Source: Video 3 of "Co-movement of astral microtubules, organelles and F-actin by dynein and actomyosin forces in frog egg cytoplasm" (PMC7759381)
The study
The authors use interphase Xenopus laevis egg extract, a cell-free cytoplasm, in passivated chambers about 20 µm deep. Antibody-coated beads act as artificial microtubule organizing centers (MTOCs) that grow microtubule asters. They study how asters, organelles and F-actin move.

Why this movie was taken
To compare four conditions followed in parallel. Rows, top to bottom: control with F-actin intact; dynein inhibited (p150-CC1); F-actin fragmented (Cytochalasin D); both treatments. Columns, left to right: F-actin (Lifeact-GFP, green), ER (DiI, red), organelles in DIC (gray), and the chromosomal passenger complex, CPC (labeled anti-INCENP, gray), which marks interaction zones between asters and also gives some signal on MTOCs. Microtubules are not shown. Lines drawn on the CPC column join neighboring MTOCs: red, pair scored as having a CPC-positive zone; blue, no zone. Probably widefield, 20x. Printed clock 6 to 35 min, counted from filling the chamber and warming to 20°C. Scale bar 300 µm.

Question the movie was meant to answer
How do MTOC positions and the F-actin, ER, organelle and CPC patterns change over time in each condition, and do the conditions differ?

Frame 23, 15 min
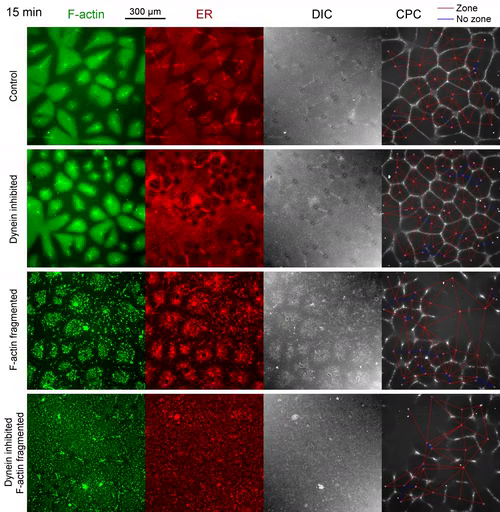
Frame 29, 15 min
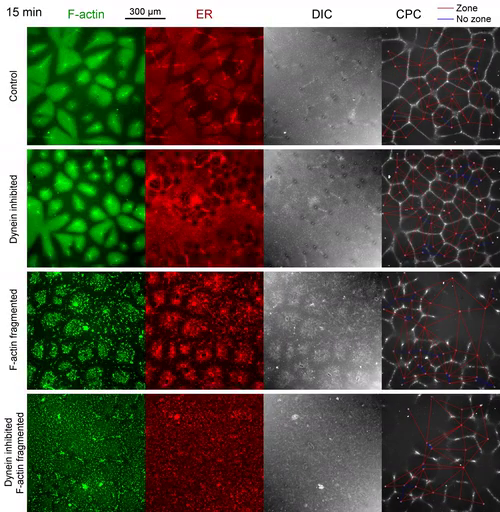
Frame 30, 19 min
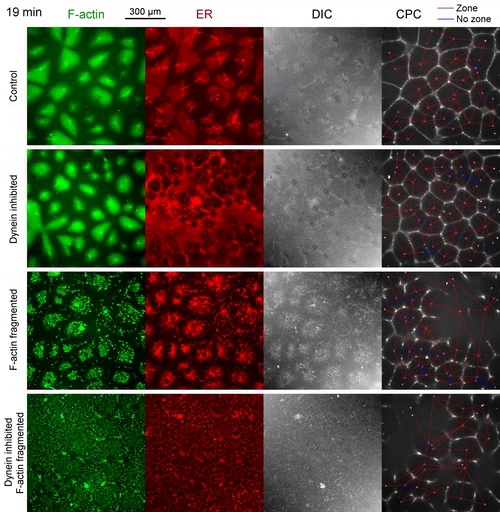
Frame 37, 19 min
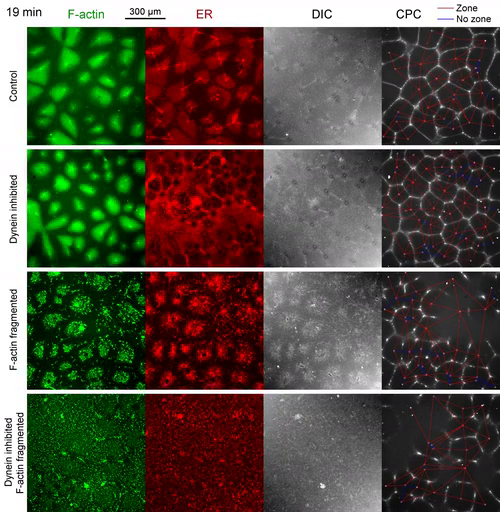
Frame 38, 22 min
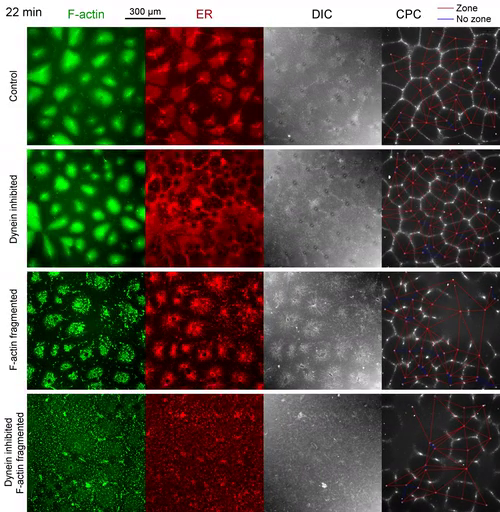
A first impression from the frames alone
Intact F-actin reverses the direction of membrane sorting when dynein is inhibited. Seen: with dynein inhibited and the gel intact, ER leaves the CPC boundaries and rings the asters. With F-actin also fragmented, ER and actin puncta collect along the boundaries instead. Inference: the contracting gel carries membrane inward and overrides a weaker outward bias, perhaps from kinesin or exclusion by dense microtubules. The two forces would then compete, with the gel deciding the direction rather than only the speed. Caveats: one field per condition, fewer MTOCs in the doubly treated field, and ER already granular after cytochalasin.

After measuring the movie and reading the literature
Without dynein, intact actin clears membrane from borders
In frog-egg cytoplasm with the motor dynein blocked, internal membranes left the borders between microtubule asters when the actin gel was intact, but collected on those borders, together with actin debris, when the gel was broken up; each condition was seen in only one field, so the cause is untested.

What is missing comes first: one field per condition, no second extract, no myosin-II, kinesin or Aurora B inhibition, and microtubules not shown. The sign difference is seen; its cause is inferred.

Where two asters meet, the CPC marks a zone that loses microtubules and F-actin. With dynein inhibited and F-actin intact, ER at CPC lines falls from 1.09 of local mean at 9 min to 0.70 at 35 min. With F-actin also fragmented it rises from 1.04 to 1.32; actin fragments reach 1.43, and DIC, free of fluorescence bleed-through, goes from 0.96 to 1.05. At 35 min ER is higher at zones in 1 of 16 tiles of the first field and 15 of 15 of the second, and the sign survives every threshold and MTOC-density match tried.

The gel-intact field reverses in time. ER starts excluded from MTOC cores and slightly enriched at zones; as actin withdraws, the mean ER ring contracts from 56 to 34 µm and ER becomes correlated with actin. Carriage by the contracting gel is the simplest reading. It agrees with the co-movement view of the source paper and a later preprint in which myosin-II flows clear organelles from the midplane.

The first reader's opposing outward transport is weaker. MTOC surroundings in the double field do not empty progressively. The excess is narrow, strongest at strong CPC, present at 24 of 28 nodes for ER and 28 of 28 for actin. Local collection at CPC fits. Against it: with CytoD alone only 12 of 26 nodes show raised ER; the ER residue in gel-intact fields appears late and lacks actin; and fragmented actin also rises at MTOCs. In Video 8 the one isolated, doubly inhibited aster loses some ER near its MTOC, which favours exclusion or weak outward transport. Exclusion by microtubules therefore stays a serious rival, and the granular ER made by cytochalasin cannot be separated from gel loss.

The paper says that with p150-CC1, with or without F-actin, organelles moved neither inwards nor outwards, illustrated with one early isolated aster. Fig 2 shows only CPC here. Video 3 suggests that statement does not extend to these fields once zones form. A 2025 paper found ER outside microtubule compartments after p150-CC1 in actin-permitting, centrosome-free extract: a partial precedent that also cautions against a simple actin rule. I found no report of the sign change, in a limited open-access search.

Decisive tests: several extracts, myosin-II inhibition without fragmenting F-actin, Aurora B inhibition in the double condition, kinesin-1 block.

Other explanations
1. Kinesin or tip-tracking moves ER outward (about 25%). For: early zone excess and MTOC depletion with dynein inhibited; in Video 8 with both inhibited, uncorrected ER grey levels fell from about 82 to 66-71 at 50-70 px from the MTOC against little change at the edge. Against: no outward pile-up there; MTOC depletion in the double field does not grow; actin fragments collect too. Kinesin was not tested.
2. Exclusion from dense microtubules pushes granules into the gap (about 30%, can combine with trapping). For: MTOC-core exclusion, the same Video 8 loss, and ER, actin debris and DIC material all collecting. Against: excess is highest at the strongest CPC. Microtubules are not shown, so this cannot be separated.
3. MTOC spacing (about 5-10%). Zones with 0-2, 3-4, 5+ MTOCs within 150 µm give 0.68-0.80 gel intact and 1.19-1.56 both, no overlap. But in the double field at 35 min the size of the excess depends on MTOC distance (1.11 at 40-60 µm, 1.47 at 80-110 µm).
4. ER granularity (about 15-20% as contributor). CytoD alone is at least as granular yet ER goes inward; with dynein off, granularity and gel loss cannot be separated.
5. Bleed-through of CPC (under 3%): DIC rises too; control nodes are brighter (182 against 137) with ER below flanks at 22 min.
6. Accident of one field or batch (about 15%). The authors report over 10 similar experiments, but for MTOC movement, not ER.

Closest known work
Nearest opened: PMC12516129 (2025, passages): p150-CC1 in actin-permitting extract leaves ER mostly outside the microtubule compartments (Fig 3E, n=2). Same: without dynein ER sits outside. Differs: no centrosomes, no actin comparison, no CPC-line measure; its result is opposite to the late gel-intact row here, so presence of actin alone does not predict the direction.
PMC13640693 (2026 preprint, passages): myosin-II flows carry all organelles off an Aurora B-fluidized midplane; LatB impairs partitioning. Same: gel carries organelles. Differs: in the passages read, no dynein inhibition crossed with actin loss; mitochondria are depleted around Aurora B in LatB, not enriched.
PMC7759381 (source, passages): gel and organelles co-move; reports no net organelle movement with p150-CC1.
PMC7173961: abstract only; contracting actomyosin in droplets.
Left as new: the sign change at CPC zones between the two dynein-inhibited fields, and ER with actin fragments on CPC nodes. Cheng and Ferrell 2019, Field 2019, Nguyen 2014, Lane and Allan 1999 were not opened, so an earlier report there is possible.

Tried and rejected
First segmentation gave false MTOCs on zone crossings; points on ridges were dropped. Checked: static structure (frame-1 ER under later masks 1.00-1.03), display saturation (0.13% of pixels or less), registration (ER-CPC correlation peaks at zero shift in the double field), spacing, normalisation, bleed-through. None removes the sign difference. Nodes in gel-intact fields: no excess at 22 min, excess at 35 min. CytoD nodes: ER weak (0.92 against null 0.79; 12 of 26 above 1). Not run: ring contraction per MTOC, CPC-ER order zone by zone, ER flow tracking (7.5 µm per pixel, about 3 min steps).

